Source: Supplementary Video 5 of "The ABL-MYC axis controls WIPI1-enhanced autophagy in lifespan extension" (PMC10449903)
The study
The authors work mainly in human U2OS osteosarcoma cells and ask how WIPI1, a protein that binds the lipid PI3P on forming autophagic membranes, is regulated and what it does in autophagy. They also examine tunnelling nanotubes (TNTs), thin bridges between cells.

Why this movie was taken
It is the tracked version of Supplementary Video 4, a live Airyscan superresolution series (about 30 min; methods give 30-60 s between images) of U2OS cells stably expressing GFP-WIPI1. GFP fluorescence appears in grey; bright GFP-WIPI1 puncta are taken to be autophagic membranes. Video 4 also included brightfield; whether it is blended in here is unsure. The authors identify a bridge connecting two cells as a TNT. Coloured marks are not fluorescence: they are tracks of individual puncta, placed by hand with MTrackJ in Fiji (1 red, 2 violet, 3 purple, 4 green, 5 yellow). Cells had 24 h of starvation or full medium; which is not stated for this movie. No clock or scale bar is visible in the frames checked; the last is nearly black.

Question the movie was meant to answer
What do individual GFP-WIPI1 puncta at the bridge between the two cells do over time?

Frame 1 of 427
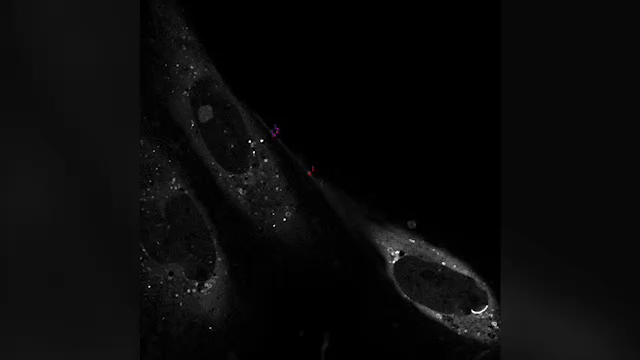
These U2OS cells carry WIPI1 in two pools. In the cytosol GFP-WIPI1 is diffuse; where PI3-kinase makes PI3P, its beta-propeller binds the lipid and concentrates the protein on membrane. In autophagy its relative WIPI2b recruits the complex that lipidates LC3, and WIPI1 forms PI3P-dependent puncta too (PMC4104028), so puncta are read as autophagic membranes. WIPI1 also works on endosomes (PMC9108610), so a punctum alone does not prove identity.

Both pools are present now: haze fills the cytoplasm, the nuclei are largely dark, and dots and small rings crowd around them. The rings suggest WIPI1 coating vesicles seen in cross-section. The cell at the far end of the bridge has the brightest haze and a strong crescent against its nucleus, probably a sheet of WIPI1-rich membrane curving around a large compartment. The elongated neighbour carries a rounded, WIPI1-filled body nearly 5 µm across over its nucleus, far larger than the puncta around it.

The far cell tapers into a thin, faint process reaching its elongated neighbour, the bridge the authors call a TNT. TNTs are typically actin-based and can carry vesicles and organelles between cells. Track 1 starts near the tapering tip, and at least track 2 starts beside the neighbour, so tracked puncta occupy both ends. The test is whether they stay, shuttle or cross; one frame cannot show direction, or whether the bridge is open at both ends.

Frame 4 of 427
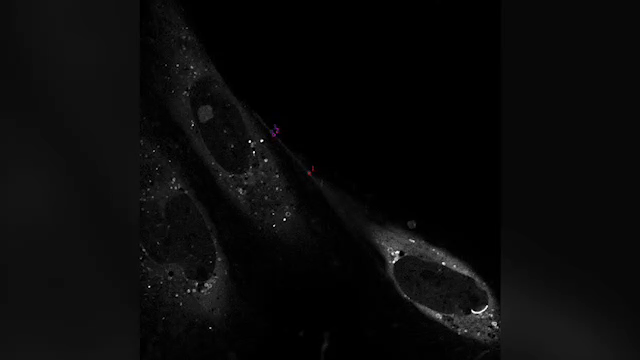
None of the GFP-WIPI1 structures moved over this interval. Puncta 1 and 2 hold their places along the bridge, and the dots, rings and perinuclear crescent keep the same arrangement. This says almost nothing about transport, because about 30 minutes imaged every 30-60 s and spread over 427 frames means each image is probably held for several frames, so these may all be one time point. A punctum that is really anchored and one about to move would look the same here.

The bridge itself is a little easier to follow. From the tapered cell it passes punctum 1, reaches the tracked puncta beside the neighbour, and seems to continue as a faint line along that cell's flank. The process may therefore lie against or over the neighbour before it joins, if it joins at all. Puncta 1 and 2 would then both sit within the thin process, where movement is confined mostly to its length.

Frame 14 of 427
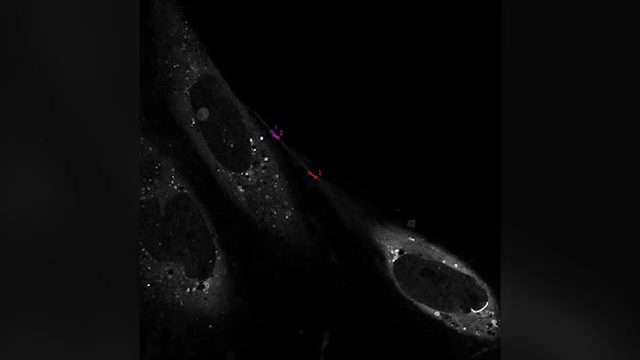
Puncta 1 and 2 have begun to move along the bridge, both toward the tapered cell. Track 1 has drawn out into a short line running down the bridge axis to the start of the taper, and track 2 has made a smaller step the same way, still beside the neighbour. The tapered cell's nucleus and crescent hold their places, so whole-field drift does not explain this.

If these puncta are vesicles, the thin process would channel them along its length. Motor transport on actin or microtubules is possible, but so is diffusion in a narrow tube or displacement with the bridge membrane: one shared step cannot separate them, and nothing has yet crossed between the cells.

Small puncta in the neighbouring cells have also rearranged, and bright ones in the elongated cell's tail have faded or left the focal plane. This is therefore a new time point, supporting the idea that the earlier stillness was a repeated image.

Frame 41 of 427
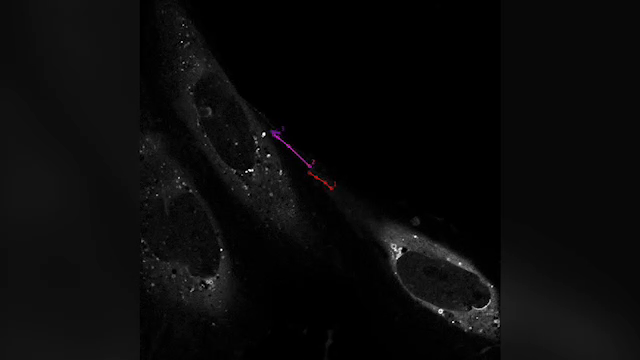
Puncta 1 and 2 keep travelling toward the tapered cell, now over several steps with no reversal. Punctum 1 advances in modest, fairly even steps of about 2.5 µm into the widening taper. Punctum 2 speeds up: its latest step, about 8 µm between images 54 s apart, is about twice the one before and roughly a third of the tapered cell's nucleus in length, and brings it close to where punctum 1 started. Punctum 3 only jogs beside the neighbouring cell.

These differences argue against the bridge membrane sliding as one piece, and the repeated direction makes free diffusion less likely. Motor-driven transport with pauses, on actin or microtubules, is probably the better fit, though neither track is labelled. Both cells shift slightly in the last step, too little to explain punctum 2's run but perhaps part of punctum 1's.

Punctum 2 has left the neighbour's flank for the exposed bridge, but whether it began inside that cell remains open. In the tapered cell the perinuclear crescent has thinned and dimmed. Over the neighbour's nucleus the WIPI1-filled body has shrunk and become a ring, brighter on one side. WIPI1 loss or a focus change could explain either.

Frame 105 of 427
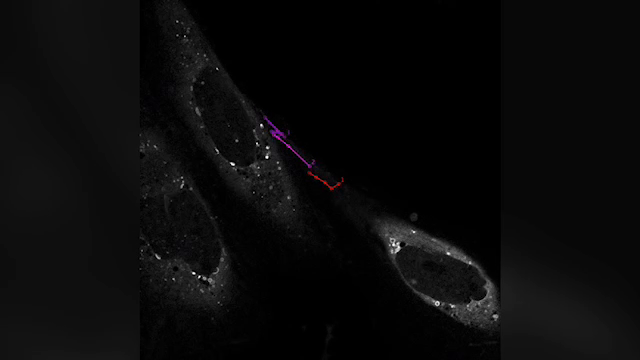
Punctum 1 can no longer be followed step by step. Its track gains no point for about four minutes, and no clear WIPI1 dot remains at its last position, so it moved, left focus or lost WIPI1. The track then resumes one step of about 3 µm away, slanting across the process. The tapered cell has meanwhile shifted almost 2 µm in the same sideways direction, so that part is probably membrane drift, leaving roughly 2 µm of advance toward the cell body. After such a gap, the hand link could also join two different puncta. Punctum 2's track has not lengthened since its fast run, so it too was lost or stopped.

Punctum 3 moves about 5 µm along the elongated neighbour's flank away from the bridge, then returns in one step of about 7 µm and moves only locally. Such reversal fits opposing motors or switching between filaments, though loose tethering is possible. Travel toward the tapered cell is therefore not shared by every punctum, and no crossing is seen.

The perinuclear crescent of the tapered cell disappears early and stays absent, while the dark compartment beside the nucleus and nearby WIPI1 rings persist. That favours WIPI1 leaving that membrane, probably through PI3P loss, though a small focus shift remains possible. The neighbour's ring over its nucleus also shrinks toward the nuclear edge and vanishes.

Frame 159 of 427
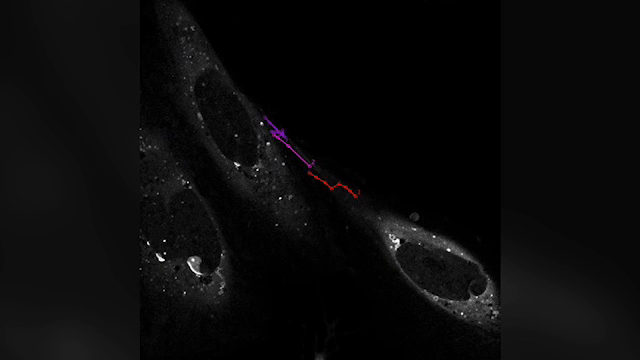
Punctum 1 travels on toward the tapered cell, now in steps that can be followed. It takes about three short steps, together about 6 µm, along the process and deeper into the taper without reversing, while that cell moves only about 1 µm, sideways, which favours transport over membrane drift. Punctum 2's track is still not lengthening and punctum 3 only jogs locally beside the elongated neighbour, so movement is individual and intermittent, and no full crossing is shown.

The largest change is in the third cell, away from the bridge. GFP-WIPI1 gathers into a crescent against its nucleus, among existing rings and dots, then brightens and spreads around a rounded compartment that seems to indent the nucleus. This takes two to three minutes. Local PI3P production recruiting cytosolic WIPI1 could explain it, on a large endosome or autophagic membrane, though a compartment moving into focus could contribute. With the tapered cell's lost crescent, it suggests that these sheets are transient.

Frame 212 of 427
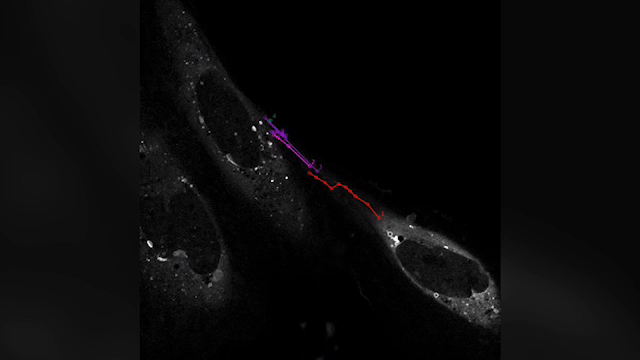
Punctum 1 now reaches the base of the tapered cell: it takes two more steps, longer than its recent ones, to the edge of the WIPI1-rich cytoplasm. Punctum 3 keeps jogging beside the elongated neighbour, then its track jumps about 13 µm, nearly half the tapered cell's nuclear length, stopping just past punctum 2's last position. The cells move less than 1 µm, and with images 54 s apart that run averages about 0.2 µm/s, plausible for motor transport. Linking so large a jump by hand could, however, mistake one vesicle for another. Long steps toward the tapered cell now occur in more than one punctum. Track 4 begins beside the neighbour; full passage between cytoplasms remains unproven.

The third cell's crescent shrinks while its rounded compartment stays faintly visible, favouring WIPI1 release over loss of the membrane. The elongated neighbour's perinuclear crescent lengthens, then dims, again suggesting brief PI3P pulses, though focus could contribute.

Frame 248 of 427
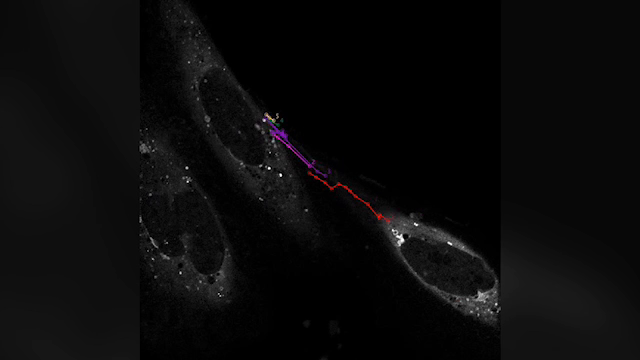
Punctum 1 finishes its trip by entering the WIPI1-rich cytoplasm of the tapered cell. It lingers at the base, makes one step inward of about 3 µm while the cells drift by less than 1 µm, and goes no further, probably docking or pausing. Because its track began near that cell's tapering tip, this is inward transport, not proof of transfer from the neighbour. Punctum 3 makes a step of about 3 µm the same way; after that no WIPI1 dot stays at its last position and its track gains no point, so it is lost from view rather than seen to wait. Track 5 begins beside the neighbour and edges toward the bridge, though drift could supply part of so short a path.

In the tapered cell, a WIPI1-rich sheet builds against the end of the nucleus away from the bridge and persists, while a ring on the nuclear flank fades. Local PI3P turnover could explain both. In the other two cells the perinuclear crescents dim, and the third cell's rounded compartment fades to a faint patch. The puncta around them stay about as numerous, so local WIPI1 release fits better than loss of the whole focal plane, although these large membranes could have shifted in depth on their own.

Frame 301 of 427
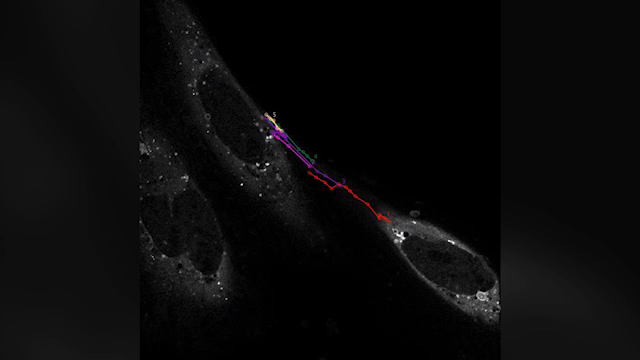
A third punctum now makes a long run toward the tapered cell: punctum 4 leaves the elongated neighbour's flank, covers about 9 µm in one jump, roughly a third of the tapered cell's nuclear length, then creeps the same way in steps of about 2 µm. Track 3, without a new point for most of this interval, restarts late about 5 µm farther on and reaches the route punctum 1 took earlier; after such a gap it may be a different punctum. Runs of several puncta go the same way, while punctum 1 only jiggles at the base, so motor transport still fits best. Punctum 5 advances, then returns close to its start, so reversals occur beside the neighbour, perhaps from opposing motors or loose tethering. No single track yet links the two cytoplasms.

In the tapered cell, the WIPI1-rich sheet at the far end of the nucleus gives way to a bright ring, about 3 µm across, which persists with signal inside. The membrane may have rounded up into a large endosome or autophagic compartment, though a vesicle moving into focus could look alike.

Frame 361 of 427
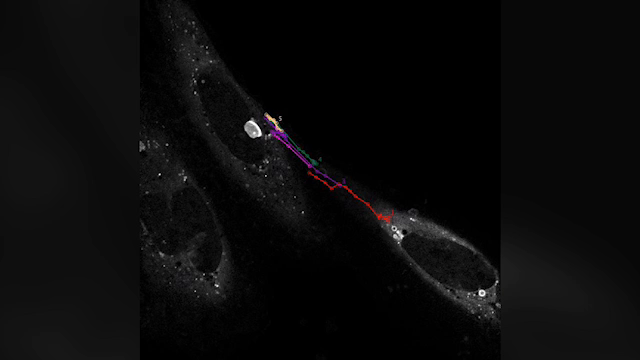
The elongated neighbour now gathers GFP-WIPI1 onto a large compartment at the nuclear flank facing the bridge. A faint patch there becomes a brilliant body within about one time point, then broadens into an oval with a brighter rim that seems to indent or overlie the nucleus. Nearby puncta do not brighten with it, so a burst of PI3P recruiting cytosolic WIPI1 is plausible, though the body could have moved into focus. At about 5 µm it far exceeds a typical autophagosome (about 0.5-1.5 µm) or omegasome, the PI3P-rich ER domain where autophagosomes form, which usually peaks near 1 µm (PMC9562894). The authors do call a large perinuclear GFP-WIPI1 sheet in their starved U2OS cells (Supplementary Video 1) an omegasome, so an outsized one is possible, as is a swollen endosome or macropinosome. The filled interior may be a coated membrane seen face-on.

Long-range bridge transport has paused among the puncta still in view: puncta 1, 4 and 5 jiggle locally, probably tethered or waiting. Track 3 does not lengthen, and its punctum is no longer visible at its last position. A crossing remains unshown.

In the tapered cell, the ring beyond the nucleus tightens by about a third and persists, consistent with a vesicle compacting, or with a different optical slice through it.

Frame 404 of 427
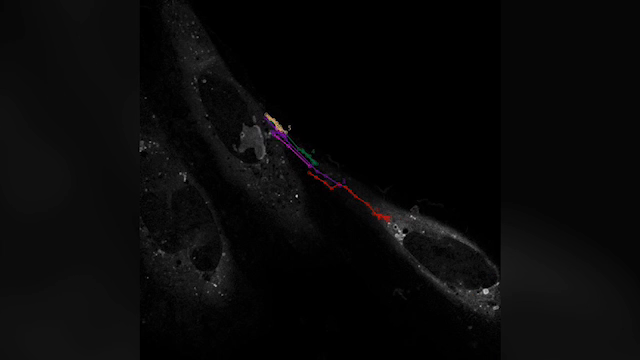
The elongated neighbour's bright body is opening into a broad WIPI1-coated sheet rather than staying a compact vesicle. It first stretches along the nucleus with a brilliant edge on the side facing the bridge, then widens into a lobed patch about 11 µm long, about twice its earlier length, while the signal thins and the edge fades. A flat or collapsed membrane folding against the nucleus, brightest where seen edge-on, now fits better than a swollen endosome, and an outsized omegasome-like sheet would look like this. Its area grows about 2.5-fold while its summed signal falls only slightly before the final dimming, so dilution of WIPI1 over more membrane probably explains much of the thinning; clipped highlights in the early body mean release cannot be excluded. The last dimming affects the whole picture and says little. The third cell repeats this faintly, with a perinuclear patch that condenses, widens and fades.

At the bridge, puncta 1 and 4 step back a short way toward the neighbour and then jiggle, while punctum 5 edges outward. The cells barely shift, so bidirectional motors or loose tethering are plausible. Travel is thus biased toward the tapered cell but not one-way, and no track yet spans both cytoplasms.

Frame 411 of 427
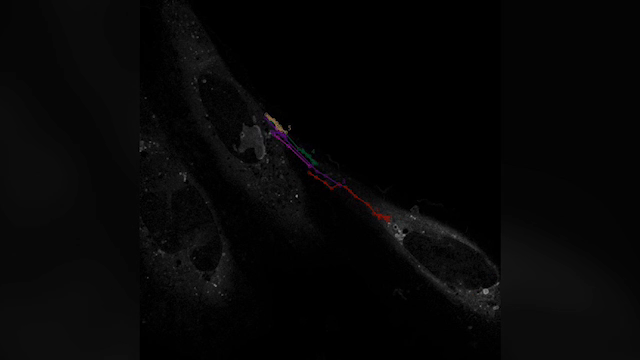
Nothing in the cells visibly changes here. The elongated neighbour's lobed WIPI1 sheet, the tapered cell's ring and the small vesicles at its base keep their shapes and places, and no track lengthens. The steady dimming is a fade-out of the video, because the hand-drawn tracks darken along with the GFP. It should not be read as WIPI1 leaving membranes, PI3P loss or bleaching, and the stillness probably means one held image rather than tethered puncta.

The tracks drawn so far still allow an overview. Paths 2, 3 and 4 start at the elongated neighbour's flank and run out along the bridge, and path 1 continues from mid-bridge into the tapered cell's base, while punctum 5 has stayed local. Together they cover the route, mostly toward the tapered cell and with gaps and short reversals, probably motor-driven. No single punctum is followed from one cytoplasm to the other, so transfer is suggested rather than shown.

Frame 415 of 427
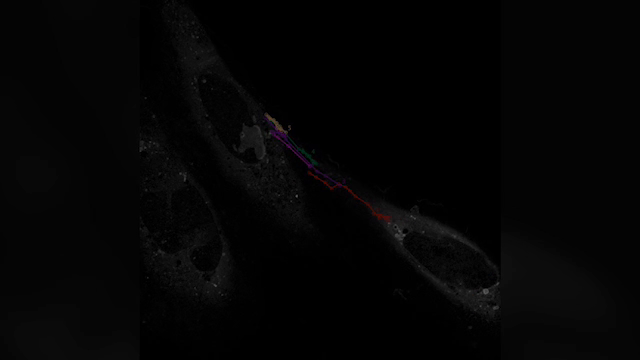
The cells show no new behaviour. The elongated neighbour's lobed WIPI1 sheet, the tapered cell's ring and the vesicles at its base keep their shapes and positions, and none of the five tracks lengthens. GFP and tracks go on darkening together, so the fade-out explains the loss of signal, and this interval says nothing about WIPI1 release or whether the puncta have stopped moving.

The paths drawn so far still leave the transfer question open. Path 3, which starts at the neighbour, ends where it meets path 1, which continues into the tapered cell's base, but different puncta made these two legs at different times. One shared transport route through the bridge is probably the simplest reading. However, vesicles moving separately within each cell's own process, side by side, could leave the same overlapping paths.

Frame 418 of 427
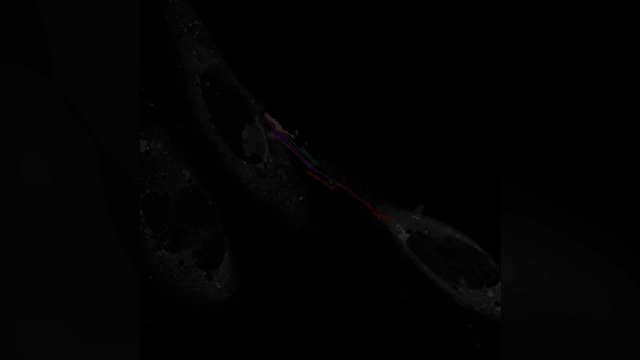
The cells are still active: one new time point appears mid-interval. Punctum 5 leaves its local patch beside the elongated neighbour and takes a step of about 2 µm along the bridge toward the tapered cell. The cells shift slightly the same way, but by less than half that step, so brief transport is likely, though one step cannot exclude loosely tethered movement. Tracks 1 to 4 do not lengthen. An unmarked WIPI1 punctum brightens in the tapered cell's process, close to where paths 1 and 3 meet, so more puncta use this route than the five tracked.

In the elongated neighbour, the lobed WIPI1 patch becomes a smoother, broader oval with a thin rim on the side facing the bridge. This weakens the flat-sheet reading: a flattened, enclosed compartment that deforms and rounds up again, with its rim seen edge-on, now fits at least as well, though a focus shift could also reshape it. The fade-out still prevents any reading of WIPI1 loss.

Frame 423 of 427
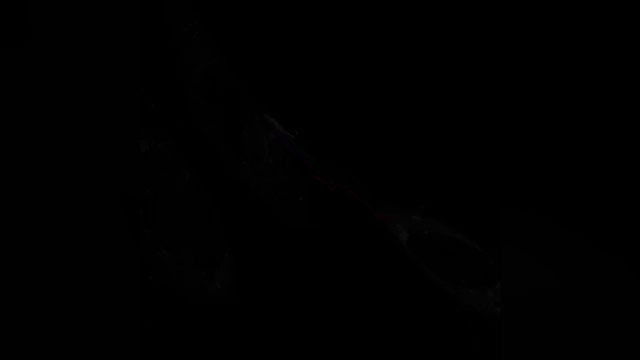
None of the cells visibly changes over this interval. The tapered cell keeps its vesicles and ring-shaped WIPI1 structures at the base facing the bridge, the elongated neighbour still shows part of the thin rim of its large compartment, and punctum 5 stays where its last outward step left it. Tracks 1, 4 and 5 do not lengthen. The outer part of track 3 can no longer be followed, but a drawn path cannot retract, so this is the video's fade-out and not a punctum turning back.

This is probably the same held time point, so it cannot tell us whether the puncta are tethered or still moving, and the lost GFP says nothing about WIPI1 release. The biological reading stands: WIPI1-positive puncta travel intermittently along the bridge, mostly toward the tapered cell and probably by motors, while transfer of one punctum between the two cytoplasms remains unproven.

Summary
WIPI1 cycles between the cytosol and PI3P-bearing membranes, so GFP-WIPI1 puncta mark autophagic or endosomal membranes in these U2OS cells. The clock of the untracked version (Video 4) gives 33 images 54 s apart, 29 min in all, each held for 13 frames. By about 3 min (frame 41), puncta 1 and 2 had moved along the bridge toward the tapered cell, punctum 2 by about 8 µm in one step. Punctum 2 was not followed further. Track 1 had a gap of about four minutes, advanced again by about 11 min, and entered the tapered cell's WIPI1-rich base by about 17 min (frame 248), where it stayed. Punctum 3 reversed near the elongated neighbour, then ran about 13 µm outward by about 15 min; punctum 4 followed by about 21 min. Punctum 5 stayed mostly local. Runs and short reversals that differ between puncta fit motor transport better than membrane drift, though no motor or filament is labelled. Meanwhile WIPI1 coated and left large membranes beside all three nuclei, including the tapered cell's crescent (gone by frame 105) and the neighbour's large body (from about 24 min, first about 5 µm, later about 11 µm long), probably through local PI3P turnover.

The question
The movie answers this partly. Individual puncta do move along the bridge, intermittently and mostly toward the tapered cell: 1 and 2 in frames 4-41, 1 again by 159-248, 3 by 212 and 4 by 301. They also reverse, as 3 does by 105, and 1 and 4 step back slightly by 404. Some apparent stops, of punctum 1 before frame 105 and punctum 3 between 222 and 300, are gaps in which no WIPI1 dot remains at the last position, so identity across them is uncertain. Punctum 1 starts mid-bridge and enters the tapered cell's base by 248; tracks 2-4 start at the neighbour's flank and end on the bridge. Frame 411 shows these paths jointly spanning the route, but no one punctum is followed between cytoplasms. Transfer is therefore suggested, not shown. Hand linking across large jumps adds uncertainty, and GFP-WIPI1 alone cannot prove the puncta are autophagosomes.

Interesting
First, WIPI1 sheets form and vanish against nuclei within minutes. The neighbour also has a filled body over its nucleus in frame 1 that becomes a shrinking ring and is absent by 105, so its later body may be a recurrence. The authors film a similar perinuclear sheet in starved U2OS cells (Video 1) as an omegasome, although omegasomes usually peak near 1 µm (PMC9562894); brief PI3P pulses on outsized omegasomes, large endosomes or macropinosomes could explain both. I am fairly sure the signal changes, less sure of the cause, because focus may contribute. Test with z-stacks, an ER and a PI3P probe, DFCP1, dextran and VPS34 inhibition.

Second, long runs favour the tapered cell. Polarised filaments could impose this; confidence is moderate from four puncta in one bridge. Test by labelling microtubules and actin, depolymerising each, and tracking many bridges with faster imaging.

Third, punctum 1 stops at the tapered cell's base beside a persistent vesicle cluster, perhaps a docking or fusion site. Confidence is low: fusion is not seen and only one punctum arrives. Test with LC3 and LAMP1 markers, and photoconvert WIPI1 in the neighbour to show whether material truly crosses.

